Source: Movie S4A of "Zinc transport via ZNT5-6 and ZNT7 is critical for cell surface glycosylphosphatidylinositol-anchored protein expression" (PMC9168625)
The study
The authors ask whether these transporters, which carry zinc into the early secretory pathway, have a role in making GPI-anchored proteins. They use knockout human cells and medaka fish (Oryzias latipes) with Znt5 and/or Znt7 disrupted by CRISPR/Cas9, and compare the fish with published zebrafish mutants in GPI-anchor synthesis genes.

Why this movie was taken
It belongs to a set recording larval behaviour in four genotypes, each in an A movie (no needle mentioned) and a B movie (touched with a fine needle). This is the A movie for a larva homozygous for the Znt5 disruption and heterozygous for Znt7 (Znt5-/-;Znt7+/-). Single panel, ordinary colour video on a dark background; no fluorescent reporter is described for the movie. The related figure shows larvae 7 to 8 days after fertilization; the exact age here is not stated. No clock or scale bar is visible in the supplied frames; frame interval and scale are not given.

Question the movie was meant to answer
What spontaneous movement and posture, if any, does a larva of this genotype show when not touched?

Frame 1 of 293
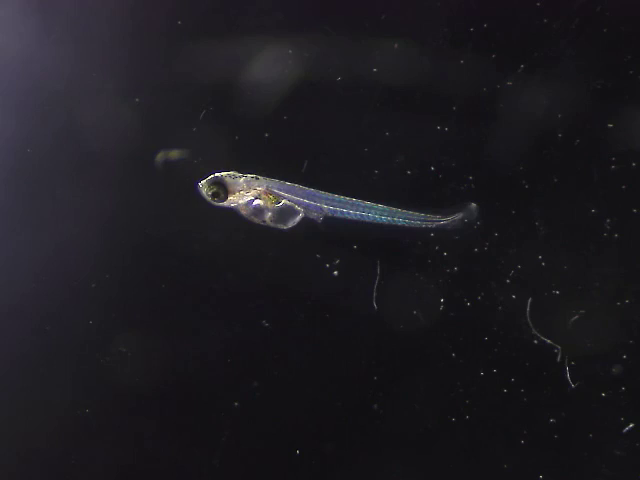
Spontaneous swimming in a medaka larva begins with hindbrain commands and spinal rhythm circuits. Motor neurons then contract the segmental trunk muscles alternately on the two sides, and vestibular reflexes and the fins keep the back upward. Surface proteins made in the secretory pathway support this circuitry, some of them held in the membrane by GPI anchors. ZNT5-ZNT6 heterodimers and ZNT7 homodimers load zinc into the early part of that pathway. This larva lacks functional Znt5 but keeps one intact Znt7 copy, so the untouched recording asks whether that remaining supply can support spontaneous movement and posture. In published zebrafish GPI-synthesis mutants, failed touch responses trace partly to sensory neurons, which is why the touch test is kept separate.

The larva has formed a pigmented eye, a long trunk and a tail fin, and its translucent belly probably still holds yolk. It shows its flank to the camera, whereas the other larvae of this series are filmed looking down on their backs. This larva therefore almost certainly lies on its side, which suggests that its righting reflexes or fins are not holding the back upward. The trunk is nearly straight, with the tail end curving toward the back. Swimming bends run side to side, so this could be a twist, a resting posture or a mild body-axis defect. One frame cannot show whether it is resting or swimming.

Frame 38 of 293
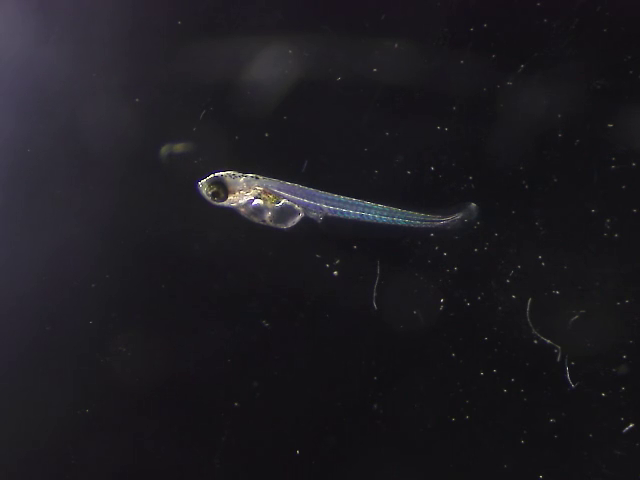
The larva's swimming circuits send no visible command for a swimming bout over this interval. Because it almost certainly lies on its side, a swimming bend would run toward and away from the camera and show as foreshortening, blur or a jump in position; none appears. Head and tail keep their places relative to the sharply focused specks almost exactly. It is probably resting on the dish floor, since those specks lie in focus with it, while a loose out-of-focus object near the snout drifts.

The pectoral fin may not be silent. A thin upright line just behind the head, where the fin is rooted, shows at the start, vanishes by about frame 15 and returns faintly near frame 28. It is probably a fin edge, which would mean that local fin motor neurons can act while the trunk is quiet.

The upward tail curve holds unchanged, so it is not a passing swimming stroke; a resting posture or a fixed axis curvature remains possible. The flank stays toward the camera, with no righting attempt.

This stillness does not yet indicate a swimming defect, since larvae also pause between bouts and the frame interval is unknown. Heartbeat and gill movements cannot be judged at this scale.

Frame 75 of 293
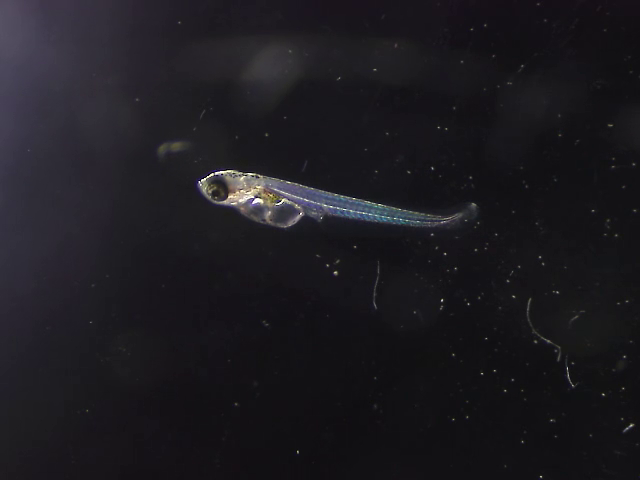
The larva makes no swimming bout or turn, but its body begins to pivot very slowly. Head and belly slide toward the back side, bringing the head's total shift since the start to about half a percent of body length, while the tail tip stays beside the same specks. The body turns as a stiff rod around its tail end, without a bend, so trunk propulsion is unlikely; drift, or weak strokes by a fin near the head, would fit better. Contact with the dish floor, at least near the tail, remains likely but unproven.

The thin line behind the head appears again near frames 68 and 75 and is gone in between, as a pectoral fin edge swinging in and out of view would be. The upward tail curve persists, so it is a held posture or fixed curvature rather than a stroke.

Stillness of the trunk cannot locate a cause. Spinal circuits may simply be receiving no descending drive during a normal pause, or the motor pathway may be impaired. The larva stays on its side without a righting movement. Nothing here yet shows whether the remaining Znt7 copy supports normal spontaneous swimming.

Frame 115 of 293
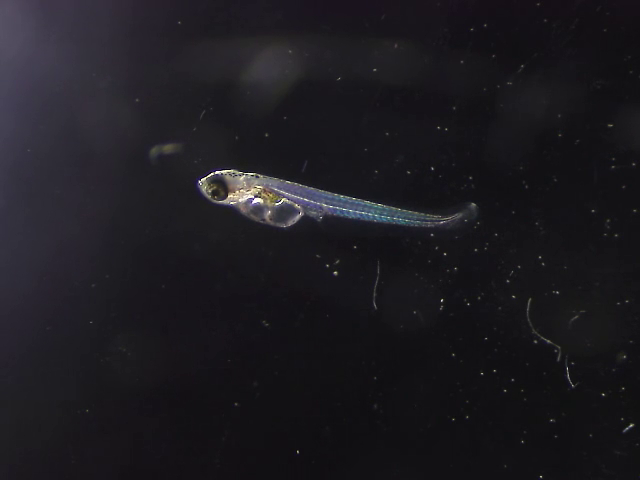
The larva still produces no swimming bout, bend or righting movement, and its slow pivot continues. The head creeps further toward the back side, to about three quarters of a percent of body length since the start, and the belly follows by less, while the tail tip holds its place beside the specks. A larva carried by general flow would shift as a whole, so an end held near the tail and a freer front fit better.

The loose, out-of-focus object near the snout has reversed: it first moved toward the larva's back and slightly tailward, and now it moves forward, away from the snout. Water at its depth is therefore not flowing steadily, and its drift says little about flow around the larva.

The presumed pectoral fin edge shows near frame 83 and is otherwise absent or faint, so any fin activity is small and does not move the body quickly. The unchanged tail curve again fits a resting posture or fixed curvature. The longer pause makes low spontaneous swimming more plausible for this larva, but it cannot separate absent swimming drive from impaired motor output.

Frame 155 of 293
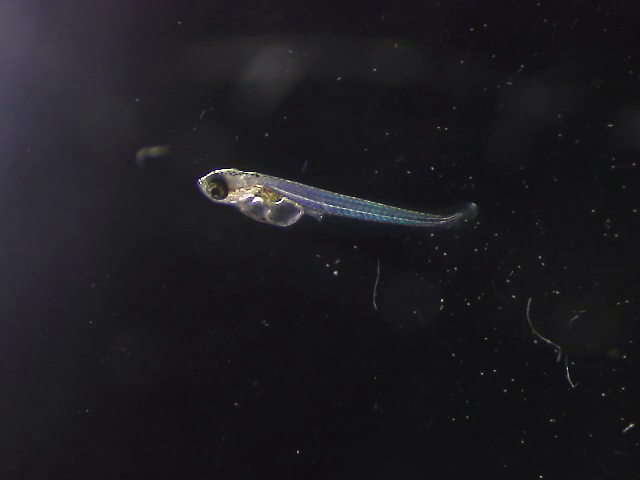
The larva passes the midpoint of the recording without a swimming bout, turn or righting movement. Its pivot continues: the head has now shifted toward the back side by a little over one percent of body length, the belly by less, and the tail tip hardly at all. That graded shift is a rigid rotation with no trunk bend. A propulsive bout would normally leave the body displaced or reoriented in one step, so none probably occurred.

The pectoral fin is the likely exception to the stillness. The thin line behind the head comes up around frames 118 to 130 and again near 148 to 150, and it is gone at 135. When it stands up, a bright patch farther back on the belly tends to dim, as if a fin blade moved forward and changed what lies over or reflects onto the belly. Weak fin strokes could contribute to the slow turning of the front end, although drift could do the same.

The loose object ahead of the snout keeps moving forward while the tail stays put, which again suggests support by the dish floor. The unchanged tail curve fits a fixed curvature or a sustained resting posture. Low spontaneous swimming cannot be assigned to reduced zinc transport or GPI-anchor synthesis from one larva.

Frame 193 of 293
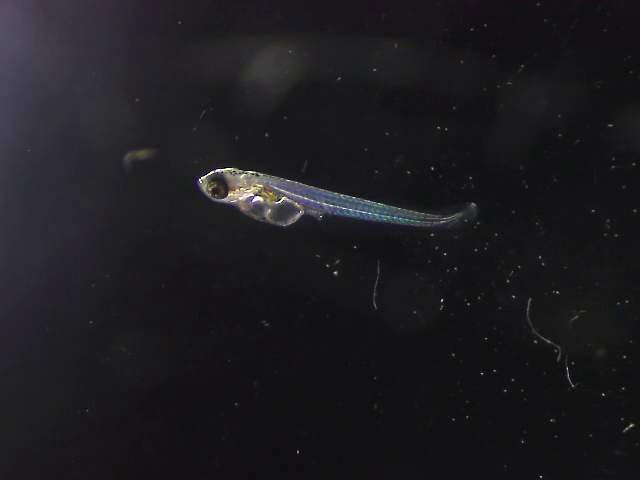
The larva's trunk muscles still produce no visible swimming bend, turn or righting movement. The head continues its slow slide toward the back side, to about one and a half percent of body length since the start, with the tail tip almost fixed, so support near the tail remains the best explanation. The upward tail curve is unchanged.

The thin line behind the head appears around frames 168 to 175 and 183 and fades in between. This local change is several times larger than the flicker along the rest of the body, so it is probably real movement, most simply of the pectoral fin. Images are renewed too seldom to give a beat rate, or to read heartbeat or gut contraction from smaller brightness changes.

If this is ordinary-rate video, the whole recording lasts only about ten seconds, which could fall within a normal pause in swimming. The lack of trunk movement shows that no obvious bout occurs here, but not whether brainstem drive, spinal rhythm or muscle output is impaired. Lying on the side is harder to explain as a pause, because a resting larva would normally keep its back up. The touch test would better probe whether the sensory-to-motor pathway can still be recruited.

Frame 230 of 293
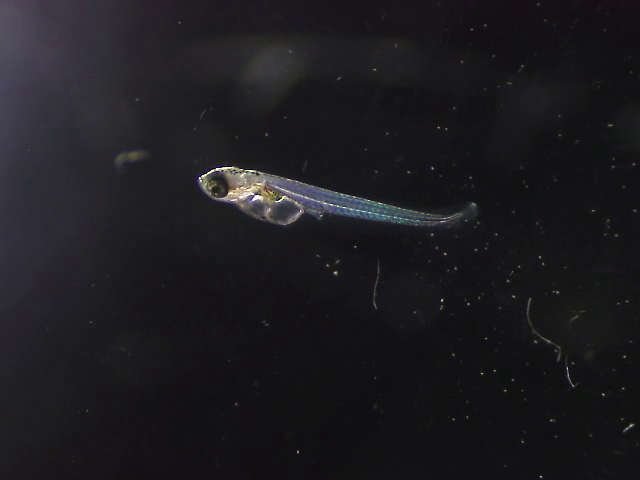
The larva makes no swimming bend, turn or righting movement, and its upward tail curve is unchanged. Head and belly slide a little faster toward the back side here, the head by just under half a percent of body length, reaching nearly two percent since the start, while the tail tip moves far less. With the larva on its side this turning runs along the dish floor, so it is a swivel about the tail rather than a rise of the head.

The thin line behind the head appears near frames 208 and 210 and again at 228 and 230. If it is the edge of a beating pectoral fin, weak fin strokes are one possible motor for the swivel; slow water movement acting on a front end that rests only loosely is the other. The frames show that the two occur together, not that one drives the other.

The body is therefore supported but not stuck, and little muscle work is needed to hold it. The frames still cannot separate a normal pause from reduced swimming drive in the trunk.

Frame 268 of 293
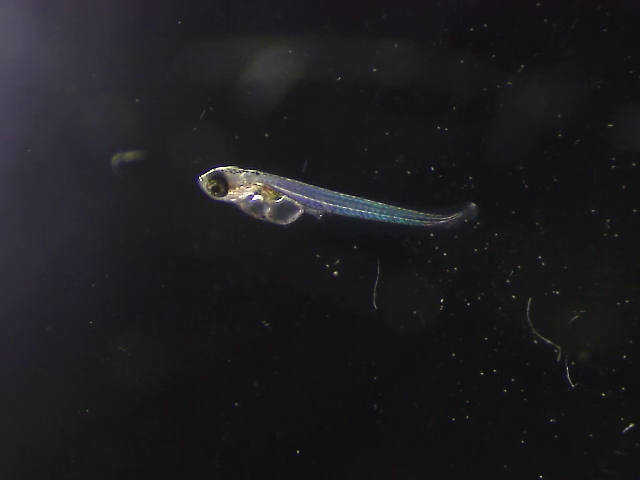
The larva's swimming circuits still drive no visible trunk bend, turn or righting movement, and the curve at the tail end is unchanged. The swivel slows but does not reverse: the head gains only about a fifth of a percent of body length, for a total of about two percent since the start. The loose object ahead of the snout slows too. A gentle water movement could lie behind both, but the object lies at another depth, so this is only a hint.

The thin line behind the head keeps coming and going, near frames 243, 248 to 250 and 268, so the presumed pectoral fin movement continues while the swivel slows. That weakens a simple link between the two.

Nearly the whole recording has now passed without an obvious spontaneous bout. For this larva the answer so far is a still trunk in a body lying on its side, with probable small fin movements. A quiet trunk fits a normal pause as well as reduced motor drive, and one larva does not show whether one intact Znt7 copy is enough for normal swimming.

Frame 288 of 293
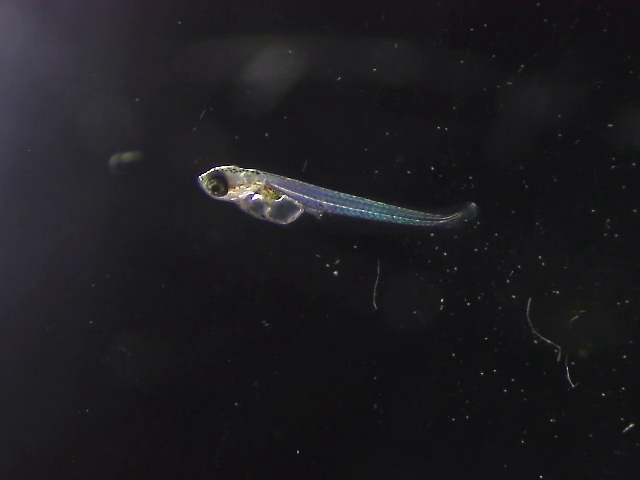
The larva ends the recording in the posture it began in, lying on its side, with no visible swimming bout, turn or righting movement. Its slow swivel picks up again, and by now the head has slid toward the back side by a little over two percent of body length, turning the body by about one degree around a nearly fixed tail tip. The thin line behind the head shows again near frames 270, 278 and 288, probably the pectoral fin edge.

Persistence of the upward tail curve rules out a passing stroke, but it does not favour a fixed axis defect over a relaxed posture, because a trunk that never bends would keep either shape.

For this untouched larva, the answer is no obvious spontaneous swimming and no righting. The two point to weak postural control together with inactivity of the trunk, while the probable fin movement suggests that the larva is alive and not wholly paralysed. Whether one intact Znt7 copy leaves the swimming and balance circuits functional remains open; that needs the touch response, repeated larvae and matched genotypes.

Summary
In a medaka larva, hindbrain commands and spinal rhythm circuits drive swimming by contracting trunk muscles alternately, while vestibular reflexes and fins hold the back upward. ZNT5-ZNT6 and ZNT7 supply zinc to the secretory pathway, where many surface proteins are made. This larva lacks functional Znt5 and keeps one intact Znt7 copy.

From frame 1 through frame 293 the larva lies on its side and makes no swimming bend, turn or righting movement, and the dorsally curved tail end keeps its shape. Two small movements occur. The head slides toward the back side by about 2.3 percent of body length, and the belly and vent by less, while the tail tip barely moves, so the body swivels stiffly by about one degree around its tail. A thin upright line just behind the head comes and goes throughout; it is probably the edge of a pectoral fin. A loose object near the snout moves first toward the back, then reverses and drifts forward after about frame 50, so it is a poor guide to flow around the larva. Real times are unknown, and new images arrive only about every fourth frame, so a very brief twitch could be missed.

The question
Untouched, this larva shows no spontaneous swimming: it keeps a nearly straight trunk and an upturned tail end, and it lies on its side. Larvae filmed in the same series as wild type, Znt5+/-;Znt7+/- and Znt5+/-;Znt7-/- show their backs to the camera, move their pectoral fins and swim in bouts within about 300 frames. The Znt5+/-;Znt7-/- larva also stays nearly still for about its last hundred frames, so stillness alone could be a pause, but it stays back-up. Failure to right is therefore the stronger sign in this larva. In the companion touch movie of the same genotype, the needle pushes the tail aside and the body stays where it is put, with no escape bend. A later paper likewise reports that Znt5+/-;Znt7-/- medaka respond to touch but Znt5-/-;Znt7+/- do not [PMC11209640]. The movie answers the question for one larva in one short recording. It cannot tell whether balance organs, descending drive, spinal circuits or muscle fail, and it does not report zinc or GPI-anchored proteins.

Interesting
1. The line behind the head brightens and fades at least once in every interval (for example, present at frames 83, 118 and 230, absent at 115 and 135), far more than other parts of the flank vary, and a bright belly patch farther back tends to dim when it appears. I think this is a pectoral fin beating while the trunk is silent; a movement of the shoulder or gill cover is the main alternative. If so, fin motor neurons and muscle still work. High-speed, higher-magnification video of the fin base would settle it.

2. The front of the body swivels around a nearly stationary tail tip (frames 1, 75, 155, 230, 288). I am sure of the displacement, but not of its cause: water movement, or weak fin strokes on a body resting loosely on the floor. Tracer particles, before and after anaesthesia, would separate these.

3. The tail end stays curved toward the back here and in the touch movie, even when the needle pushes it. This could be sustained tone, a mild axis defect or a set left by lying coiled in the egg shell; double mutants without Znt5 and Znt7 did not hatch and had to be freed by hand [PMC10113262], though how this larva hatched is not known. Skeletal staining and imaging under anaesthesia, compared with siblings, would distinguish these.

